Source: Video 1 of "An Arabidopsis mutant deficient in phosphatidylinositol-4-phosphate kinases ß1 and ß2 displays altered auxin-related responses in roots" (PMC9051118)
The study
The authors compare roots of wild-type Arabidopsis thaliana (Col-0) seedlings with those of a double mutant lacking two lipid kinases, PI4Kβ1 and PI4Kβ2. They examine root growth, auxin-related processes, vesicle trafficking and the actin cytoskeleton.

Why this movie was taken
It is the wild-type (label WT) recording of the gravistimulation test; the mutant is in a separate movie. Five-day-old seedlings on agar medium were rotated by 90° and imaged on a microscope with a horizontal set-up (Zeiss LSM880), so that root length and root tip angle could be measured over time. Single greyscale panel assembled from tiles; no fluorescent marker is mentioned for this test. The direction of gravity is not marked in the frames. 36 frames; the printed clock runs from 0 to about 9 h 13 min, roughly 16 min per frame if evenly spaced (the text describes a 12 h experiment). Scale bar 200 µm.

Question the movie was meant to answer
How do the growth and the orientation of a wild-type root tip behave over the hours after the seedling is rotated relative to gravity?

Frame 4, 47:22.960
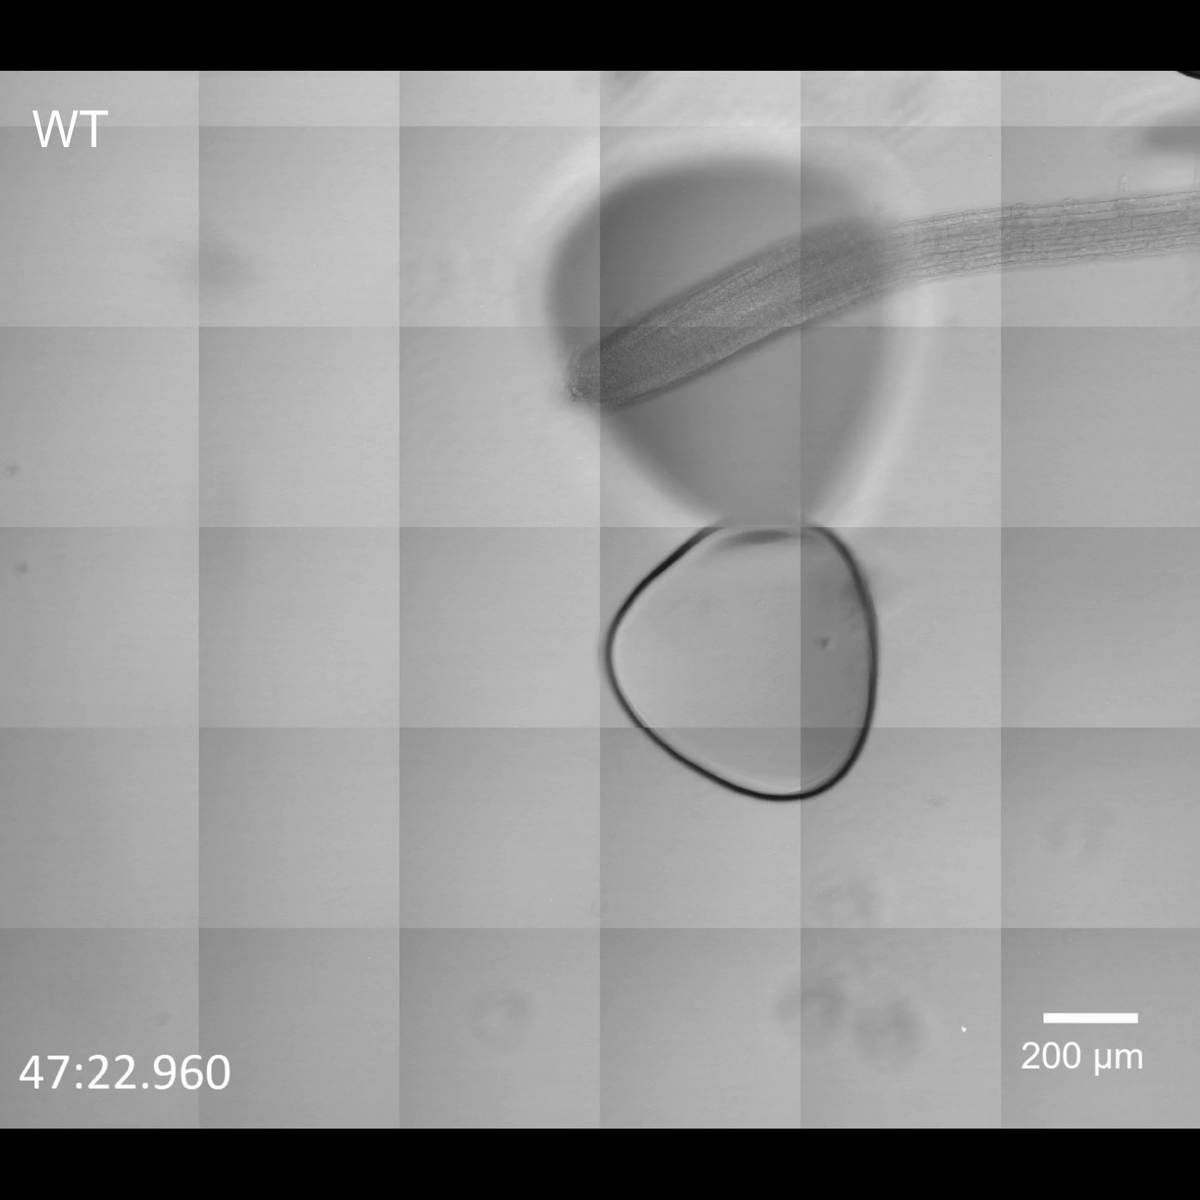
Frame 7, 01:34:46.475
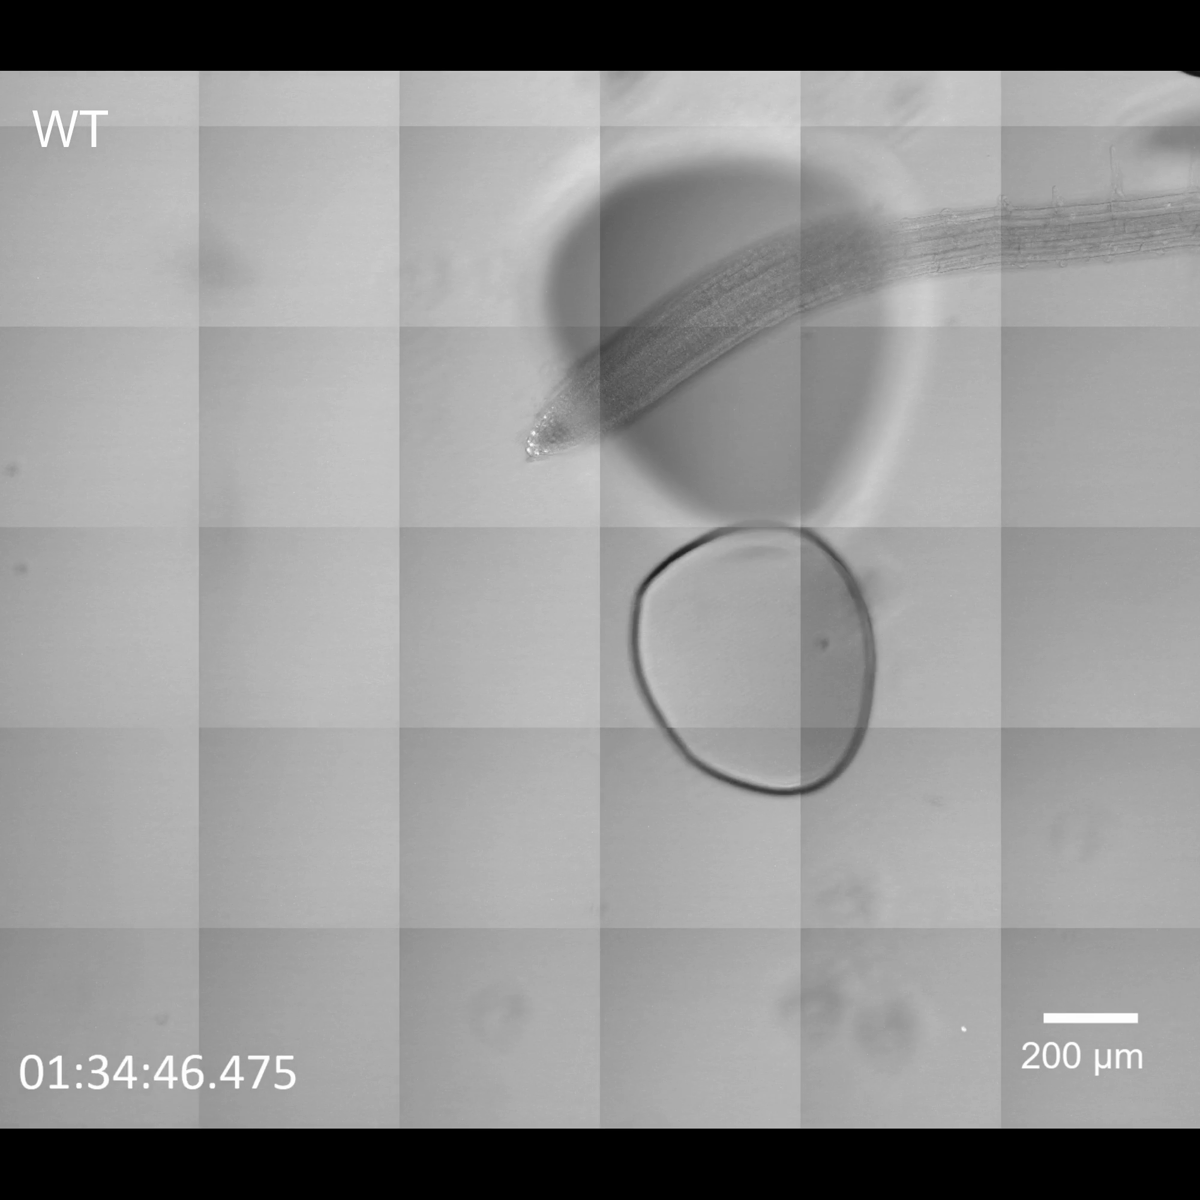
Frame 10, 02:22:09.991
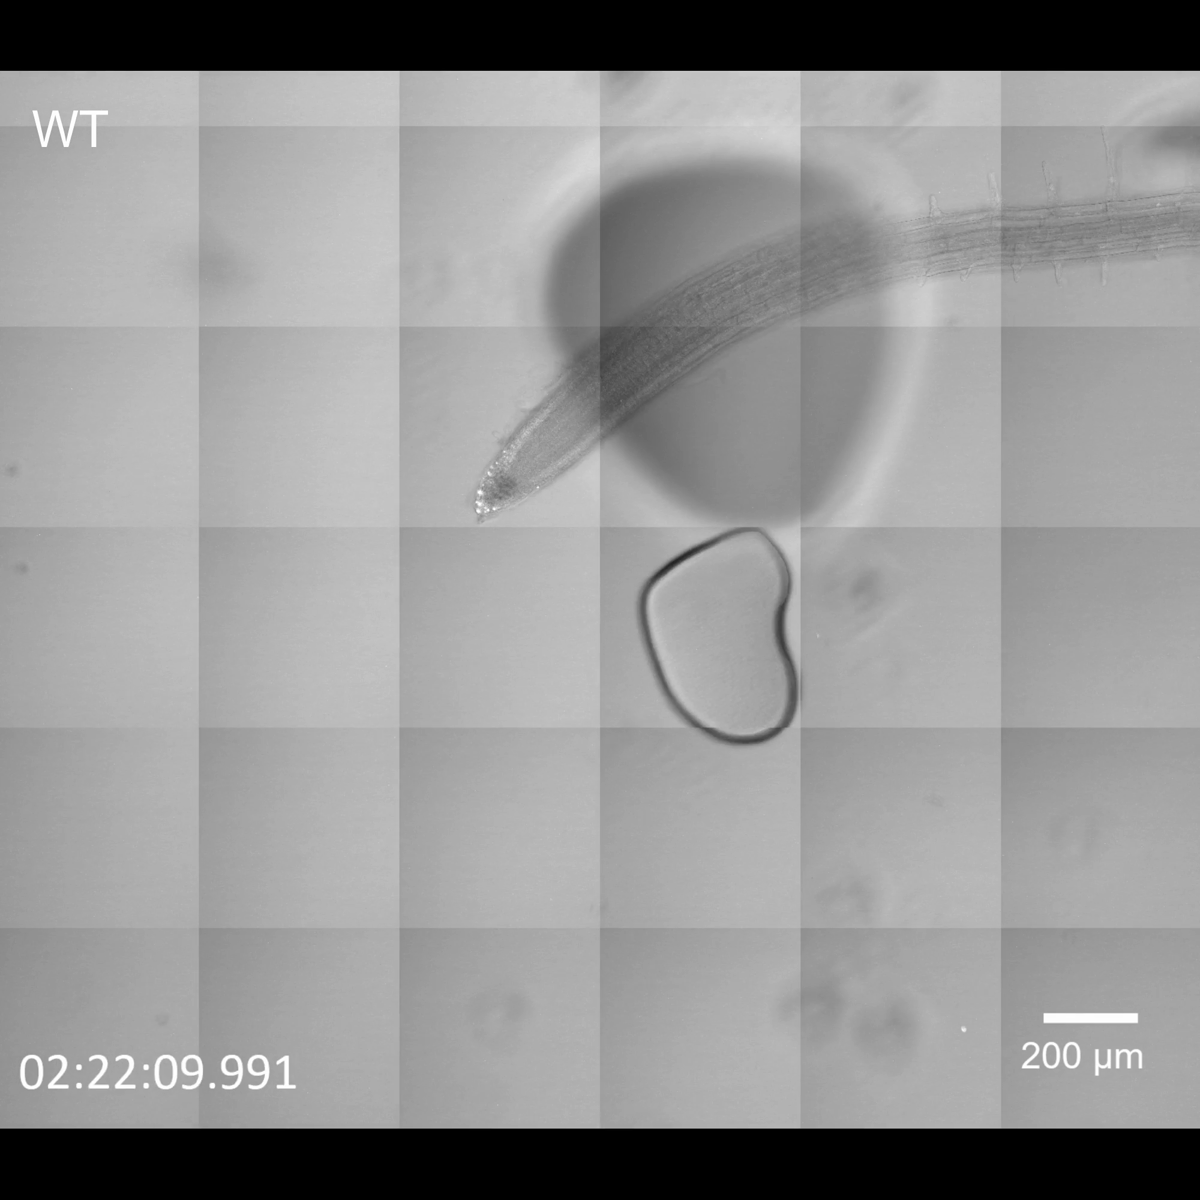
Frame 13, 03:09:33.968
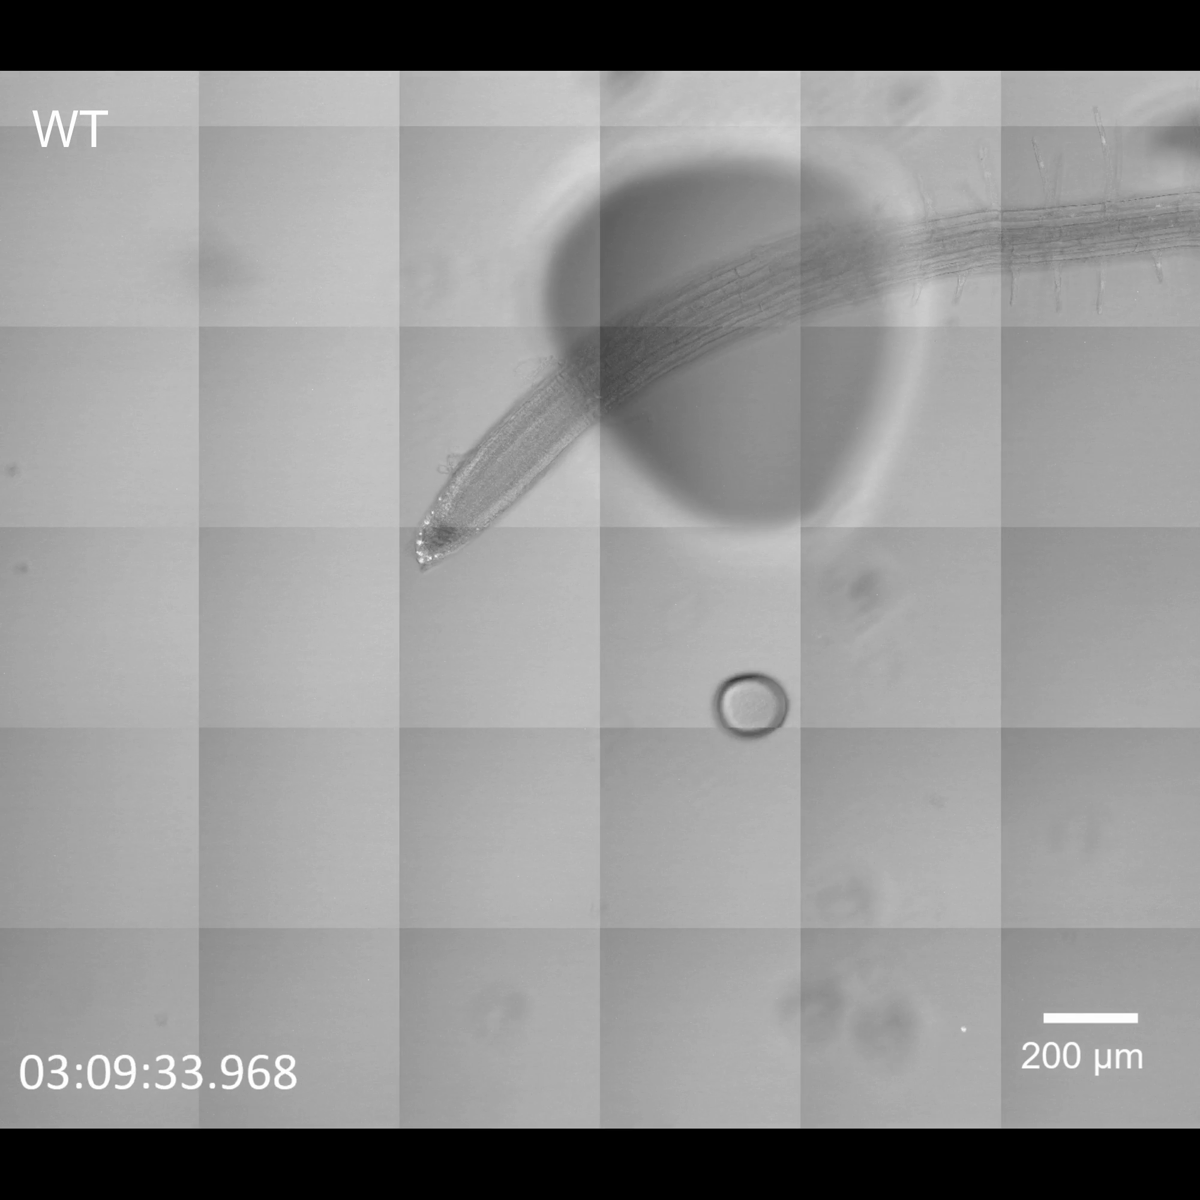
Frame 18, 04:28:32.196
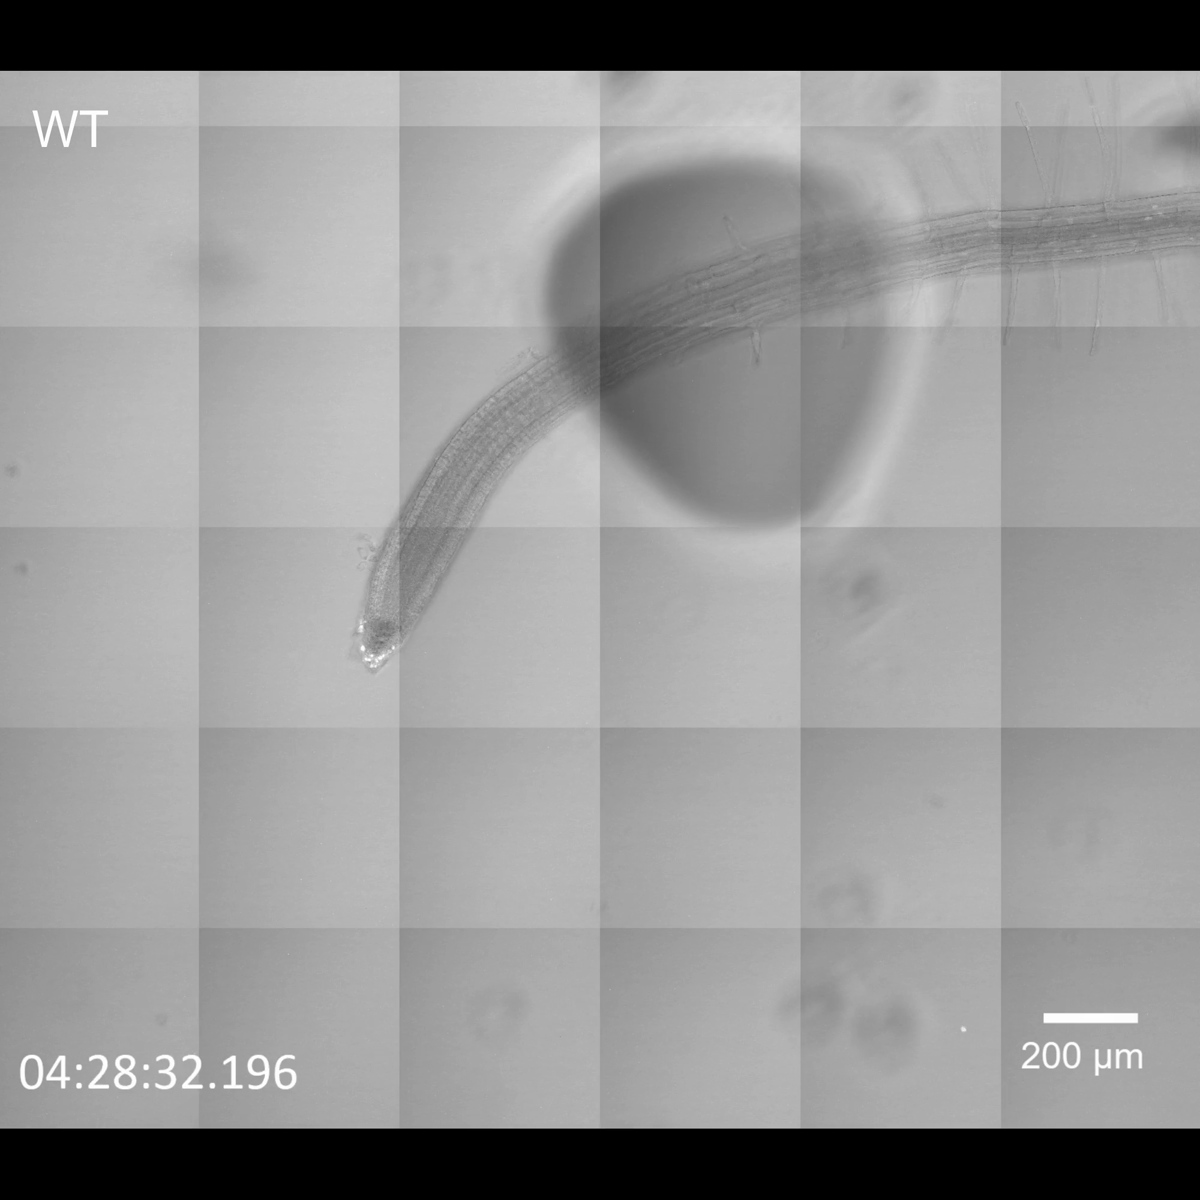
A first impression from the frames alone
Steering lulls at about 45–50° below horizontal, then strengthens again while growth stays even. Frames: the turn falls from about 5° to under 2° per 16 min by 2 h 22. Only 4–5° more is gained by 3 h 10, and then the turn rebuilds to nearly 5° per 16 min. The tip advances at 3.2–3.5 µm/min throughout. Known from other work: the lateral auxin gradient in Arabidopsis roots is lost near this angle (PMC7601833), and how bending continues afterwards is unexplained. Inference: the response may consist of two separable pulses, such as an auxin-driven one followed by a renewed or auxin-independent one, or an intrinsic oscillation of steering may be superimposed on gravitropism. A smooth decline with tip angle would not predict the second rise.

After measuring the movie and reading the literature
A tilted root pauses its turn, then resumes
In one wild-type Arabidopsis root laid on its side, the tip turned fast for two hours, slowed to about a third of that rate for an hour, then turned fast again; the pause is measurable, but its cause is untested and the root was visibly displaced just before it.

What would decide the cause is missing: a second wild-type root, an undisturbed root, another tilt angle and an auxin reporter. What follows concerns one root.

A root laid on its side should bend quickly, then more slowly as its tip nears the vertical. This tip turns at 4-5° per frame for most of the first two hours, falls to about 1.4° per frame between 2 h 06 and 3 h 10 at 44-49° below horizontal, then climbs back to about 4.5° before fading. Three registration windows and an independent midline agree, and the stage does not drift. The first reader saw correctly, in 1 of 1 wild-type root.

The pause is not just a tilt of the whole root. Measured against older tissue it remains in 4 of 4 usable patches: 1.1-1.5° per frame in the lull, then 3.8-4.6°. I first thought that tissue behind the tip swung back and concealed continued steering. That does not stand: the two patches showing it slipped along the root, since their spacing collapses in a way growing tissue cannot, and the better patch at x about 750 did not rotate back during the lull.

Growth was even only from about frame 8. Before that, mature tissue slid forward by 56 µm and part of the root bowed upward by 32 px before settling, while small air pockets vanished and the apex crossed the edge of a dark out-of-focus body. The lull follows directly on this disturbance. Contact and force are not shown, and mature tissue rotated by only about 2°, so this does not fully explain the fast first bout. Ageing tissue later straightens by about 5° in clear agar, an ordinary process but too slow alone to make the lull.

The most likely reading, at about 40%, is ordinary bending and straightening made uneven by early displacement. Pure settling, an internal oscillation and a two-phase signal all remain open. The tip later turns back by about 4°, which suits an oscillation, but fewer than two cycles are seen. The reported loss of the auxin gradient lies near the same angle, yet one tilt cannot separate angle from time. The mutant shows one smooth hump; it is no wild-type repeat, but it does not support a general oscillator.

The source paper's hourly mean is nearly straight and its four stills are too sparse; neither shows a lull, and the text read mentions none. The nearest opened work treats root gravitropism as bending opposed by straightening, like a damped oscillator. What remains new is a single two-bout turn, of untested cause.

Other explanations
1. Mechanical settling alone (about 20%). For: early sliding and bowing, vanishing air pockets, apex crossing the dark body's edge at frames 3-8. Against: contact is not shown, the dark body keeps its shape, and the rebound is a local bend formed outside it. Test: undisturbed roots; not available.
2. Intrinsic oscillation of steering (about 20%). For: a second slowing and a reversal of about 4° at frames 24-28, with troughs near 2.5 h and 6.9 h. Against: fewer than two cycles, 1 root, no dip in the mutant. Test: more roots and longer recording; not available.
3. Two gravitropic phases, auxin-dependent then auxin-independent (about 15%). For: the lull at 44-49° below horizontal lies near the angle at which the auxin gradient is reported lost. Against: one tilt angle only, so fixed angle and fixed time cannot be separated; no reporter.
4. Measurement artefact or out-of-plane bending (about 5%). Against: two methods, three windows, stable stage, apex in focus, steady advance during the lull.

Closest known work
Nearest, PMC10773994 (passages read; its figures not viewed): horizontally tilted Arabidopsis roots, curvature along the root over time, bending opposed by proprioceptive straightening, analogous to a damped oscillator that can overshoot. Same: opposed bending and straightening, possible oscillation of tip angle. Differs: dynamics strongly damped (Q about 0.44), and no mid-turn lull and rebound in the passages read. What is left as new: a lull near 45° with a rebound to nearly the original rate, in 1 root.
PMC7601833 (passages read): a review; auxin gradient disappears at about 50° from vertical and later bending is unexplained. Same: similar angle. Differs: no turn-rate lull in the passages read.
PMC5920048 (passages read): root tip angle imaged every 2 min for 8 h; asymmetry signals gone by about 2-2.5 h. No lull in the passages read.
Search abstracts only, not opened: PMC7010715 (straightening in maize roots), PMC11706685 (bending in myosin xif xik roots), PMC5066484 (roots bending under axial force).

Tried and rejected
- Body-recoil explanation: withdrawn, because the x650 and x700 patches slip (impossible spacing, correlation 0.44-0.55 in the lull). Before frame 9 the x750 and x850 patches also have shrinking spacing to x940 (212 to 190 px, 141 to 95 px) and are not used there.
- Chained apex tracking stuck on tile seams and was discarded.
- The mask midline is unusable before frame 9, where it merges with the droplet edge.
- Sideways sweep at fixed rows is produced by growth behind a bend and is not evidence of recoil.
- Patch (16,130) in a check stalls at a seam and was not used.
- Tip stall at frames 3-5 rests on hand-marked tips and is not claimed.
- Auxin cannot be judged in this brightfield movie.

